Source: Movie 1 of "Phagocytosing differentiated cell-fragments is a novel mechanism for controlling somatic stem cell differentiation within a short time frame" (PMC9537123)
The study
The authors give human somatic stem cells, including Muse cells (SSEA-3-positive cells sorted from bone marrow mesenchymal stem cells), fragments of dying differentiated cells and examine what the stem cells do with them and what happens to them afterwards.

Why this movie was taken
It is a functional test of human Muse cells carrying the calcium sensor GCaMP-3 (brighter when calcium rises). They were incubated for 3 days with apoptotic mouse cardiomyocyte fragments, then co-cultured for about a week with a slice of damaged mouse heart across a porous membrane, and replated on glass. Live two-photon imaging (950 nm excitation). A single panel shows GCaMP intensity in false colour, from dark blue (0) to red (4095). 70 mM KCl is added to depolarize the cells, at 20 s according to the figure legend; a label marks the KCl. The printed clock runs from 00:00:00 to 00:01:50, apparently h:min:s. Scale bar 50 µm.

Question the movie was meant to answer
Does the calcium signal in these cells change when KCl is added, and if so when, where and in which cells?

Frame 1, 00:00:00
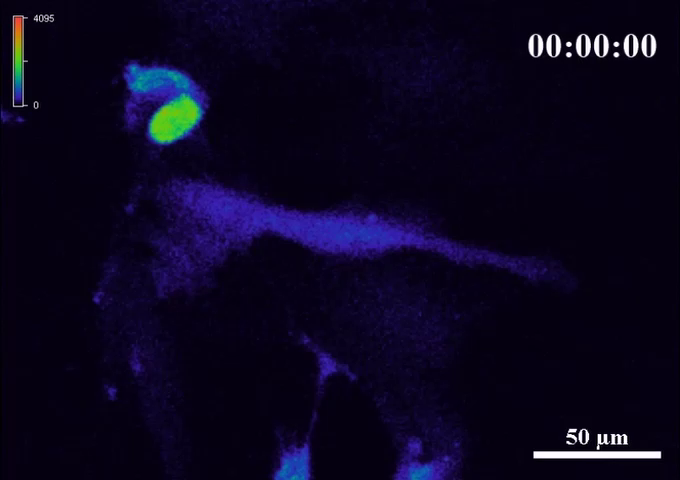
These are human Muse cells exposed to dying mouse cardiomyocyte fragments and then to damaged heart tissue, and the test is whether they now handle calcium like excitable cells. In a working cardiomyocyte, depolarization opens voltage-gated L-type calcium channels, and the entering calcium triggers further release from the sarcoplasmic reticulum through ryanodine receptors. Pumps and the sodium-calcium exchanger then clear it. Adding 70 mM KCl collapses the potassium gradient and depolarizes the membrane directly, so a cell with enough functional voltage-gated channels should brighten as calcium binds GCaMP-3.

Before KCl, most cells appear to be at rest. A spindle-shaped cell roughly 165 µm long, with a broad, thin spread at one end, has low, fairly even GCaMP-3 signal. Broad, flat neighbours beneath it, beside its broad end and above it are barely brighter than the background, and two moderately brighter cells lie at the edge of the field. One cell stands apart: a sharply bounded oval about 23 µm long is already near mid-scale, beside a dimmer crescent. The oval is probably a nucleus filled with GCaMP-3, as described in overexpressing, often damaged neurons (PMC5904127), though a compact, calcium-loaded cell is possible. Because brightness also depends on sensor amount and cell thickness, each cell must be compared with its own baseline.

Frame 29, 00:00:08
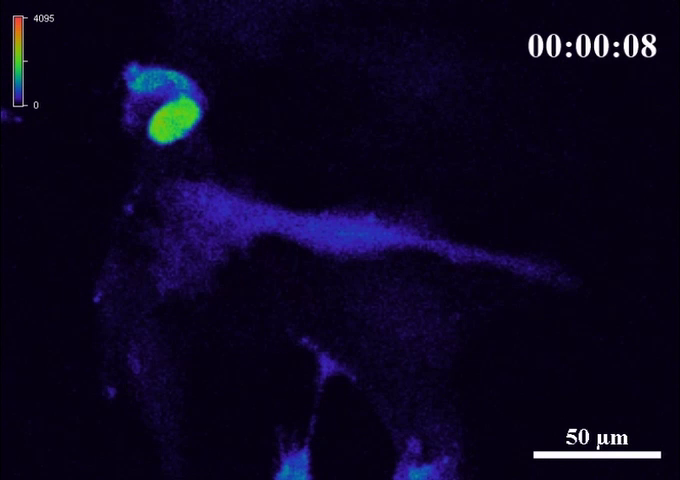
The cells hold a steady resting calcium level through these eight seconds, before any KCl label appears. In the spindle-shaped cell, GCaMP-3 signal stays low from the broad end to the thin tip, and the slight variations in its thicker middle are no larger than the frame-to-frame noise. Neither this cell nor the two at the edge shows a spontaneous transient or a travelling calcium wave, so influx and release are probably balanced by pumps and exchangers. That does not exclude beating-type activity: the clock advances in 2 s steps, so a cardiac transient lasting under a second could be missed, and eight seconds is too short to rule out slow oscillations.

The bright oval and its dimmer crescent also hold constant, so the oval was not caught at the peak of a brief transient. Its steadiness fits either accumulated sensor or sustained high calcium. The flat baseline makes a later rise easier to attribute to KCl.

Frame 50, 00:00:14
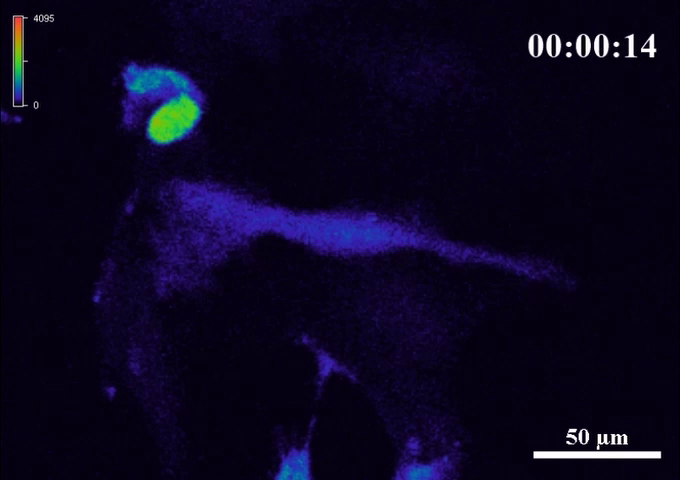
The cells are still at rest, with no calcium transient or wave in the spindle-shaped cell, the two cells at the edge or the oval and its crescent up to 14 s. The small differences in GCaMP-3 signal come and go between neighbouring frames, so they are noise rather than calcium events.

The longer baseline adds two things. No cell drifts steadily up or down, so resting calcium is not visibly creeping up under the two-photon laser, and bleaching of the sensor is too slow to see so far. Any slow spontaneous oscillation would need a period well beyond this window, or an amplitude below the noise. The KCl label has not appeared, so this quiet state says nothing yet about whether the cells carry working voltage-gated calcium channels, which would probably stay mostly closed at a polarized resting potential.

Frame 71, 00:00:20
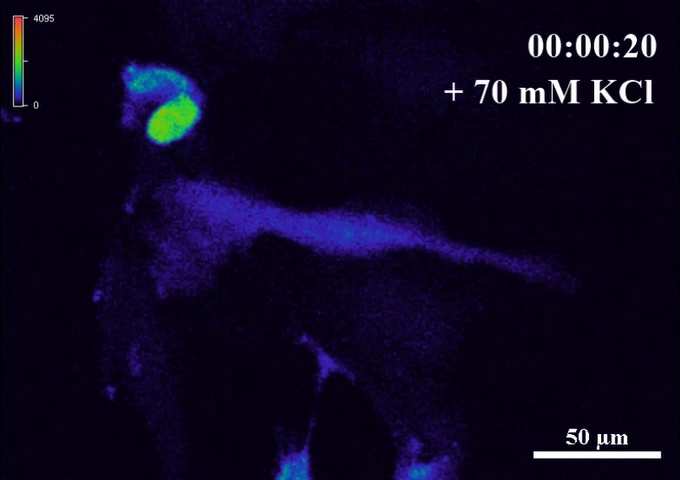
The cells have not responded yet: at 20 s, as the KCl label appears, GCaMP-3 signal in the spindle-shaped cell, the two cells at the edge and the oval with its crescent is still at the level held since the start. The cells also keep their position and outline, so there is no sign so far of a disturbance from adding the solution that could mimic a calcium change.

This frame is therefore best taken as the end of the baseline. Potassium probably still has to mix and diffuse to the cells. Once it arrives at about 70 mM, the potassium equilibrium potential should move to roughly −15 to −20 mV, well into the range where L-type channels open in cardiomyocytes. Depolarization and channel opening take only milliseconds, so a short lag would mostly reflect delivery, whereas a long one would point to slower routes, such as gradual store release.

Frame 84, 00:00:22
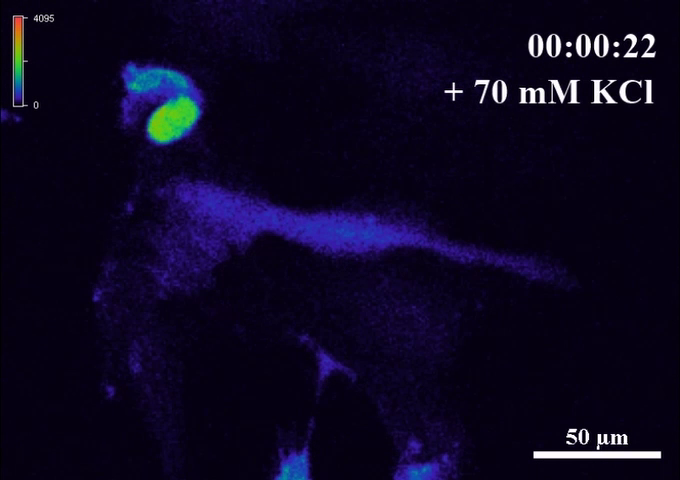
The cells show no calcium response two seconds after the KCl label appears: GCaMP-3 signal in the spindle-shaped cell's thicker middle and broad end, the two edge cells, and the oval with its crescent stays within a few per cent of its level at 20 s. If KCl has reached the cells, any voltage-gated entry is still too small to see. More probably it is still mixing, so this short delay does not yet argue against working channels.

The spindle cell's thin, broad end also keeps its shape. Its lower margin is scalloped, but the same notches were there before the label, and the sheet covers the same area with the same signal. It is therefore neither retracting nor contracting. The lack of any jolt in these thin regions, which would be the first to show one, fits the idea that the added fluid has not yet disturbed the cells.

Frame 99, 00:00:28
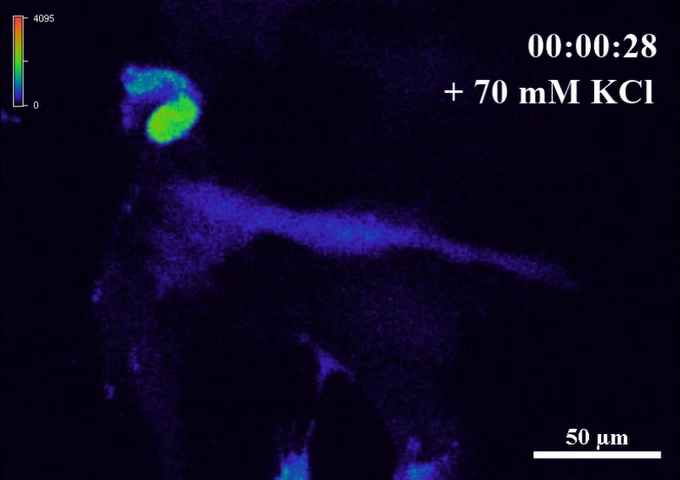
The cells still show no calcium response eight seconds after the KCl label appears. GCaMP-3 signal in the spindle-shaped cell stays at baseline from its broad end through the thicker middle to the thin tip, with no local hot spot where entry might begin. The oval with its crescent also changes no more than the noise. The edge cell with short spikes dims by under a tenth, the opposite of what calcium entry would do.

Working L-type channels would admit calcium within milliseconds of depolarization, and GCaMP-3 would report a sizeable rise within about a second, so the silence means either that potassium around these cells has not risen enough or that they have few usable channels. Delivery remains plausible: without good mixing, potassium needs minutes to diffuse a millimetre.

The sheet at the broad end keeps its area and scalloped margin, and no cell has moved, so nothing yet suggests that the added fluid has reached the cells.

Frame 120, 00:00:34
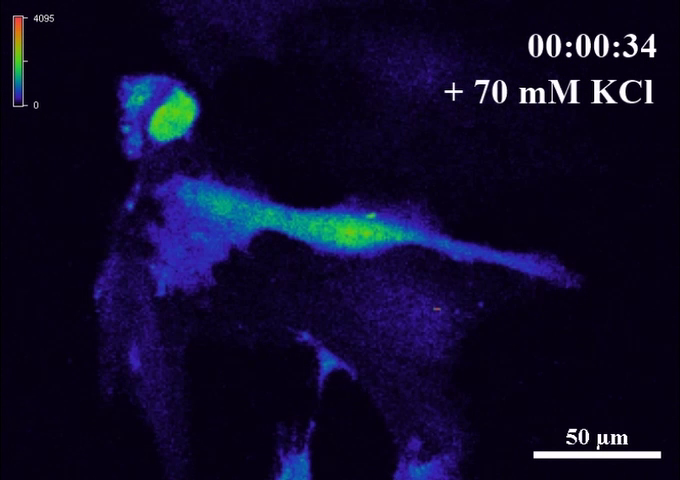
Calcium is now rising in several cells at once, from about 30 s, some 10 s after the KCl label. In the spindle-shaped cell GCaMP-3 signal is already about 1.5 times rest at 30 s, nearly four times rest by 34 s and still climbing, with the middle, broad end and tip rising together and no front travelling along it. The flat neighbours start in the same 2 s step. The flat cell below, the branched process at its border, the flat cell beside the broad end and two faint cells above reach about 2.5 to 4 times rest. A shared onset suggests that potassium has reached the whole field, rather than a signal passing from cell to cell. It fits depolarization opening voltage-gated channels in most of these cells, though it does not identify them. The climb over seconds is far slower than a cardiac transient, so potassium is probably still rising.

The two edge cells brighten by about a third at 30–32 s and are already falling. In the same step the crescent is redrawn, and the cells then shift by almost a micrometre, so the arriving solution probably disturbed the focus. Such small changes are therefore doubtful. The several-fold rises are too large for that alone, and the oval dims slightly rather than brightening.

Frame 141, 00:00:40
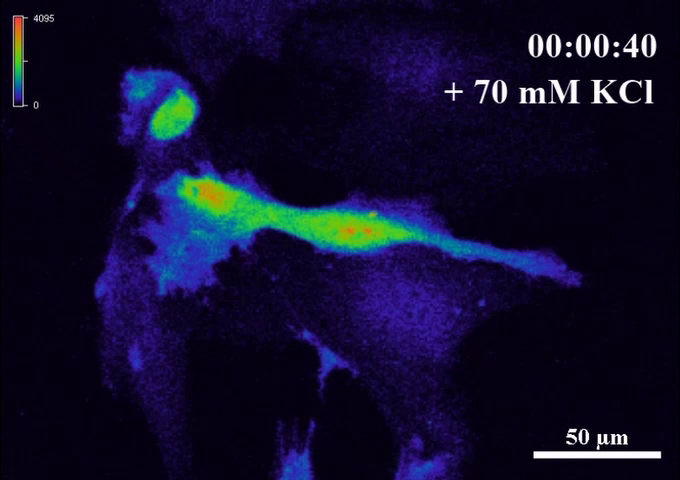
The spindle-shaped cell's calcium keeps rising, but its regions are now out of step. The brightest part of the thicker middle reaches about two-thirds of scale by 38 s and then stops climbing, suggesting that entry and removal are in balance there. The base of the broad end lags, then climbs steeply between 36 and 40 s to match it, while the sheet around it has paused. The neck between stays dimmer and no crest crosses it, so this looks like a second phase of entry or store release at one site rather than a travelling wave. It qualifies the earlier picture of even entry over the whole membrane. Fine ruffles also become clearer at this end, so a thickness or focus change may add to its brightening.

The flat cell below levels off at about six times rest, with almost the same time course as the spindle's middle. The flat cell beside the broad end and the two above level off at about 3.5 to 6 times rest. Their absolute signal is low, but relative to rest they respond as strongly as the spindle's middle, so responsiveness is widespread. The two edge cells are back at or below rest, and the oval has dipped by under a tenth. There is no clear shortening.

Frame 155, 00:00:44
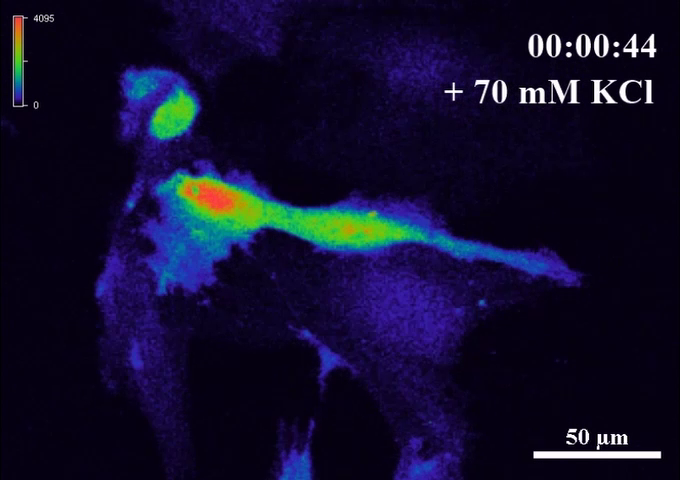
The spindle-shaped cell's two calcium-rich regions now move in opposite directions. GCaMP-3 signal at the base of the broad end climbs to near the top of the scale by 42 s, then spreads toward the neck by 44 s, while the thicker middle slips back a little. In the middle, removal or channel inactivation probably now slightly outweighs supply, rather than just balancing it. Membrane voltage should be nearly uniform along a cell this short, so the split points to local differences in channels, store release or clearance, with calcium-induced release a plausible but untested amplifier at the base.

The spread toward the neck could be calcium diffusing from that site, but no crest crosses to the middle. A small dim inclusion, probably a vesicle or vacuole, keeps its place within the brightening base, making a large focus shift less likely. The brightest pixels may be near saturation, hiding the true peak. The oval, edge cells and faint neighbour show no clear new rise, and the spindle cell does not visibly shorten.

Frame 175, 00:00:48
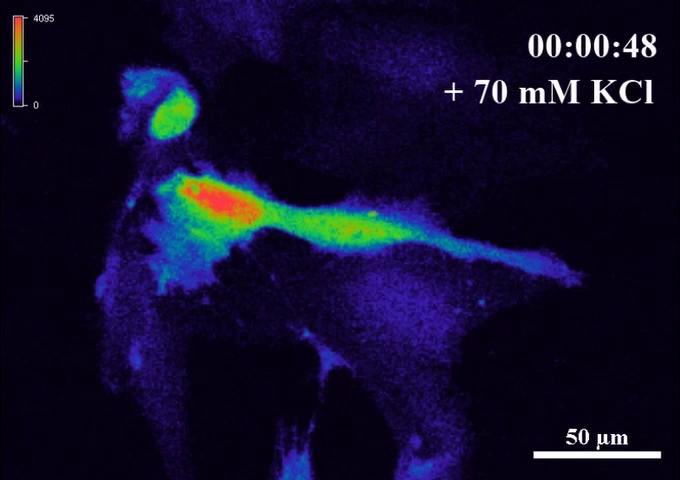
The spindle-shaped cell keeps loading calcium at its broad end while its thicker middle recovers. Between 44 and 46 s the near-maximal GCaMP-3 signal fills out an elongated body about 35 µm long and 14 µm wide, then intensifies slightly at its neck side by 48 s. The thin sheet around it brightens by about a fifth, so calcium is still rising throughout this end. The middle falls by nearly a tenth and the tip dims slightly, so removal now exceeds supply there.

The body stops sharply at the neck. Over about 5 µm the signal drops from roughly 12 to 5 times rest, although both sides were equally bright before KCl. In continuous cytoplasm calcium should even out over so short a distance within seconds, so free diffusion from one hot spot fits poorly. The body could be a nucleus, but in neurons calcium crosses the nuclear envelope without measurable delay (PMC1950097), and the sheet outside it also rises late. Two overlapping cells, a spindle and a triangular one, each with its own response, now fit better, though no membrane is visible between them. Thick perinuclear cytoplasm of the second cell would then explain the body.

The flat neighbours hold their raised signal, and the oval and edge cells show no clear new rise.

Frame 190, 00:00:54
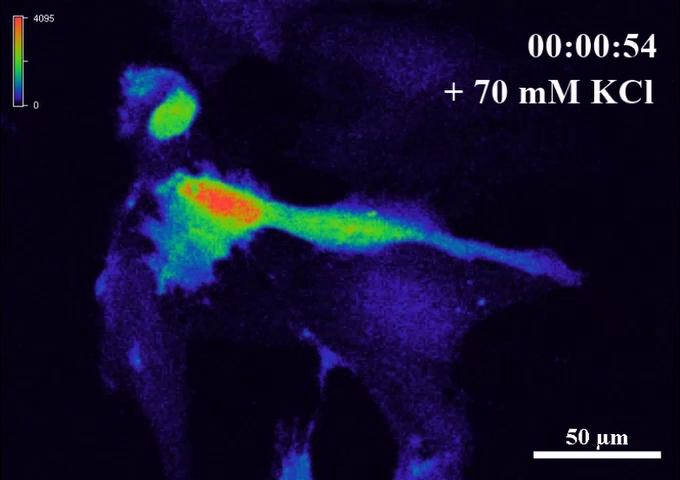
The spindle-shaped cell's broad end has reached its peak in the elongated body, where GCaMP-3 signal is strongest at about 46–50 s, roughly 16–20 s after the rise began. Its neck-side part then eases slightly while its core stays near the top of the scale. Supply and removal are probably close to balance there, although near-saturated pixels could hide a small further change.

The thicker middle does not yet level off. It loses about another tenth between 48 and 54 s, yet stays more than four times above rest. With potassium still high, channels should partly inactivate but not all close, so a small sustained influx could slow the fall; slow pumping would look similar.

The adjoining sheet is still loading: its signal climbs by nearly a quarter over these six seconds, and its lower corner brightens too. Calcium therefore rises last in the part farthest from the body, which fits slow spread from the body into the sheet or later entry there. The body's outline stays put, and the step at the neck persists. The flat neighbours hold or begin to ease, the oval and edge cells show no clear response, and the spindle cell does not visibly shorten.

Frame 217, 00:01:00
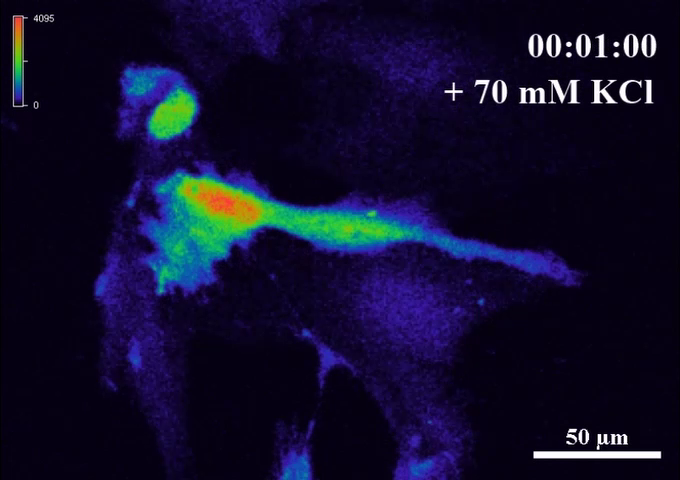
The spindle-shaped cell now starts to clear calcium from the elongated body in its broad end, so the peak there was a short plateau. GCaMP-3 signal in the body's core holds until about 56 s, then falls by some 6% by 60 s, with the neck-side part leading. Removal now probably exceeds supply there. GCaMP-3 loses its signal within a few tenths of a second in beating heart cells (PMC4630588), so this slow fall reflects the cell, not the sensor. Bleaching is unlikely, because the oval does not dim.

The middle falls by a similar fraction but stays well above rest, which still fits a small sustained influx or slow pumping. The sheet crests at 56–58 s, at more than eight times rest, and its lower corner is still rising, by about a third over these six seconds. The order is therefore middle, body, sheet and finally corner, so calcium seems to move outward through the broad end over some 20 s, probably by slow spread, although later local entry would look similar.

A very thin strand, visible since about 36 s, joins the neighbour's branched process to the broad end; no signal is seen passing along it. The edge cells remain unresponsive.

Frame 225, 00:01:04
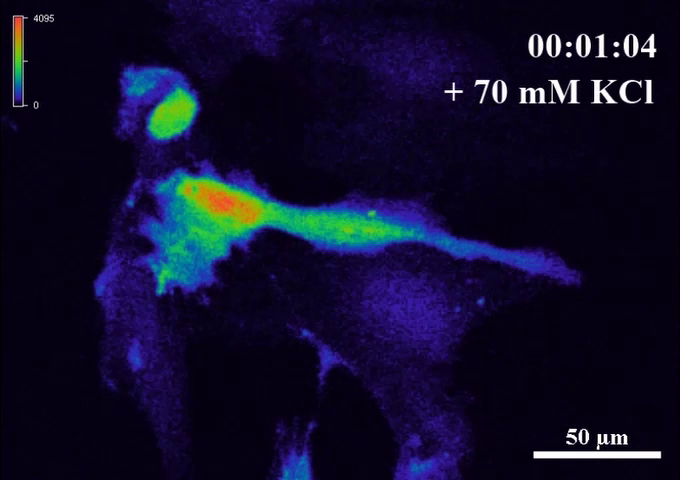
The spindle-shaped cell is still clearing calcium, but slowly. GCaMP-3 signal in the elongated body slips slightly further by 64 s, as its near-maximal core gives way to a somewhat lower level, and the thicker middle loses a similar small fraction. Both regions remain far above rest more than 30 s after the rise began. With KCl still present, the membrane probably stays depolarized, so a small influx through incompletely inactivated channels could nearly offset pumping; slow extrusion or reuptake would look the same. The two regions now drift down together, so the difference between them lies mainly in the timing and size of their peaks.

The adjoining sheet holds its level, while its lower corner gains about another tenth, so the late rise is only now reaching the far edge. The oval and edge cells show no response, and the flat cell below stays raised. The thin strand remains faintly visible from the branched process to the broad end, with no brightening on either side to suggest signalling between these cells. The spindle cell does not shorten.

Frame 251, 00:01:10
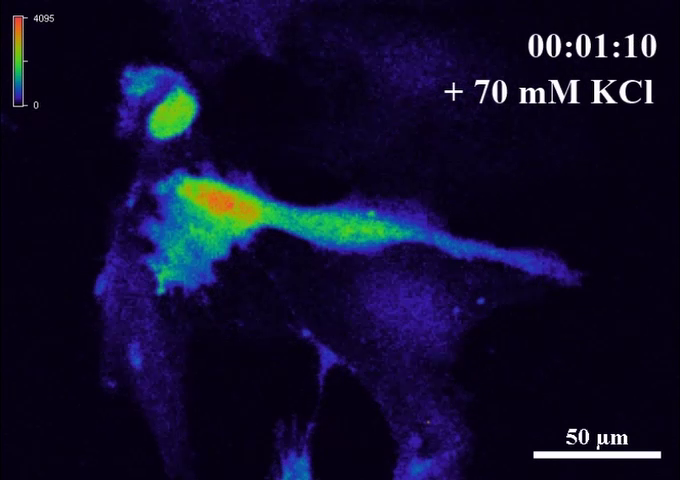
The spindle-shaped cell continues its slow calcium clearance, with no second rise or oscillation. GCaMP-3 signal falls by about 5% between 64 and 70 s in the elongated body, the thicker middle and the sheet alike, so the whole structure is now clearing in parallel. About 40 s after the rise began, it is still far above rest, whereas a cardiomyocyte clears a normal beat's calcium in under a second.

Depolarization itself may help explain this. The sodium-calcium exchanger normally brings in three sodium ions for each calcium ion it expels, so a less negative membrane weakens extrusion just as some influx probably persists. If this cell relies on the exchanger, the slow fall need not mean poor pumps; only washing out the KCl would separate these possibilities.

The flat cell below and the two above also ease by a little under a tenth, while the flat cell beside the broad end holds its raised signal. The oval and edge cells still show no clear response, and the thin strand persists.

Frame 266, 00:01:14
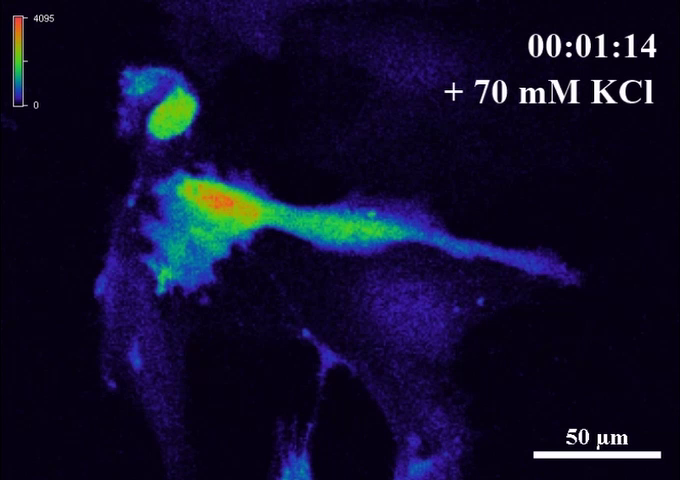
The spindle-shaped cell is in the same slow clearance phase, and little changes over these four seconds. GCaMP-3 signal in the elongated body, the thicker middle and the open sheet eases by only 2–3%, and all stay far above rest. The sheet's lower corner brightens by a few per cent but stays below its level at 64 s, so this looks like slight movement of a thin edge rather than a separate site of entry. The parallel fall suggests that removal only slightly exceeds supply everywhere in the cell.

The flat neighbours now differ in how they recover. The two cells above have lost between a quarter and almost half of their rise since about 50 s, the cell below less, and the cell beside the broad end hardly any. Differences in pumping, exchanger activity or residual influx could explain this.

More than 50 s after the KCl label, and with most neighbours responding, delayed delivery no longer explains the silence of the rounded cell and the two edge cells. They probably have fewer usable channels, or sensor that responds less, as a nucleus-filled sensor in a damaged cell might.

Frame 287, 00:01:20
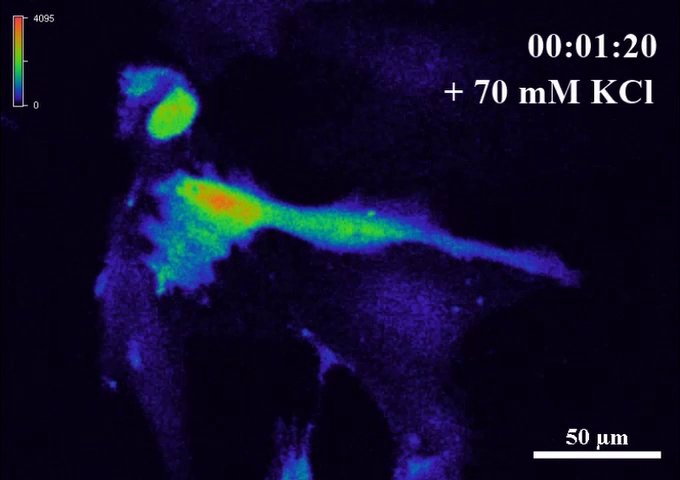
The spindle-shaped cell is still clearing calcium slowly in all its regions. GCaMP-3 signal in the elongated body and the thicker middle eases by about 3% between 74 and 80 s and the thin sheet by about 5%. The sheet's lower corner falls by nearly a tenth after its small brightening, so that brightening did not mark lasting entry at the edge; a small shift of this thin margin could contribute.

A minute after the KCl label, every region remains well above rest. That still fits a depolarized membrane with some residual influx and slow extrusion. No second rise, oscillation or shortening appears.

The flat cell below keeps easing slowly and the cell beside the broad end holds, both several times above rest, so the raised calcium is not peculiar to the spindle cell. The edge cells stay near rest. The oval has crept up to slightly above its starting level, a change small enough to come from focus.

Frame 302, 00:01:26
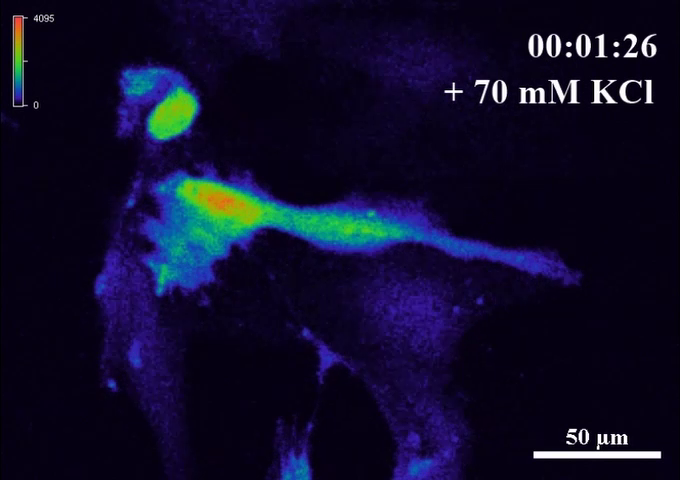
The spindle-shaped cell is still removing calcium only slightly faster than it is supplied. GCaMP-3 signal in the elongated body eases by about 1% by 86 s, and the thicker middle changes little beyond the noise. The open part of the adjoining sheet dims by a few per cent, which supports the view that the broad end is clearing calcium as a whole. The sheet's lower corner does not fall further and keeps a narrow brighter streak. That is more likely a fold or thicker ruffle holding more sensor than a separate site of calcium entry.

More than 55 s after the rise began, the cell is far above rest, with no oscillation or shortening. This fits sustained depolarization, with some residual influx opposing slow extrusion, rather than repeated beating-type release. The flat cell below stays raised, and the edge cells and the oval do not change. The thin strand remains at the limit of detection, without any calcium change in the cells on either side.

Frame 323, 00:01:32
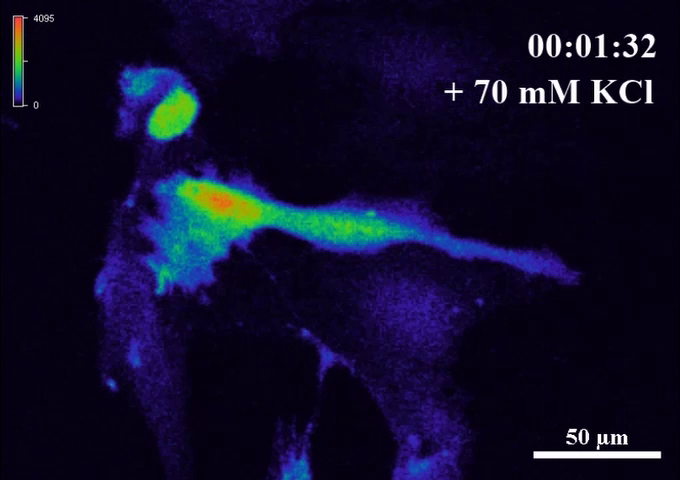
The spindle-shaped cell has stopped clearing calcium: entry and removal are now matched. GCaMP-3 signal in the elongated body no longer falls, and the thicker middle, the neck and the sheet are all 0–3% brighter at 92 s than at 86 s. The body stays at more than nine times rest, the sheet at about seven times and the middle at nearly four times. The levelling happens in all regions together, although they peaked at different times, so a shared cause such as the steady membrane potential in high potassium is likely. Falling calcium also slows its own removal, because pumps and exchangers work more slowly at lower calcium.

The thin strand between the neighbour's branched process and the broad end is still there along the same path, which suggests a persistent fine process, such as a retraction fibre or thin cell bridge. The flat cell below does not brighten along with it, so there is no evidence that calcium passes between the cells. The oval stays level and the edge cells show no response, and no oscillation or shortening appears.

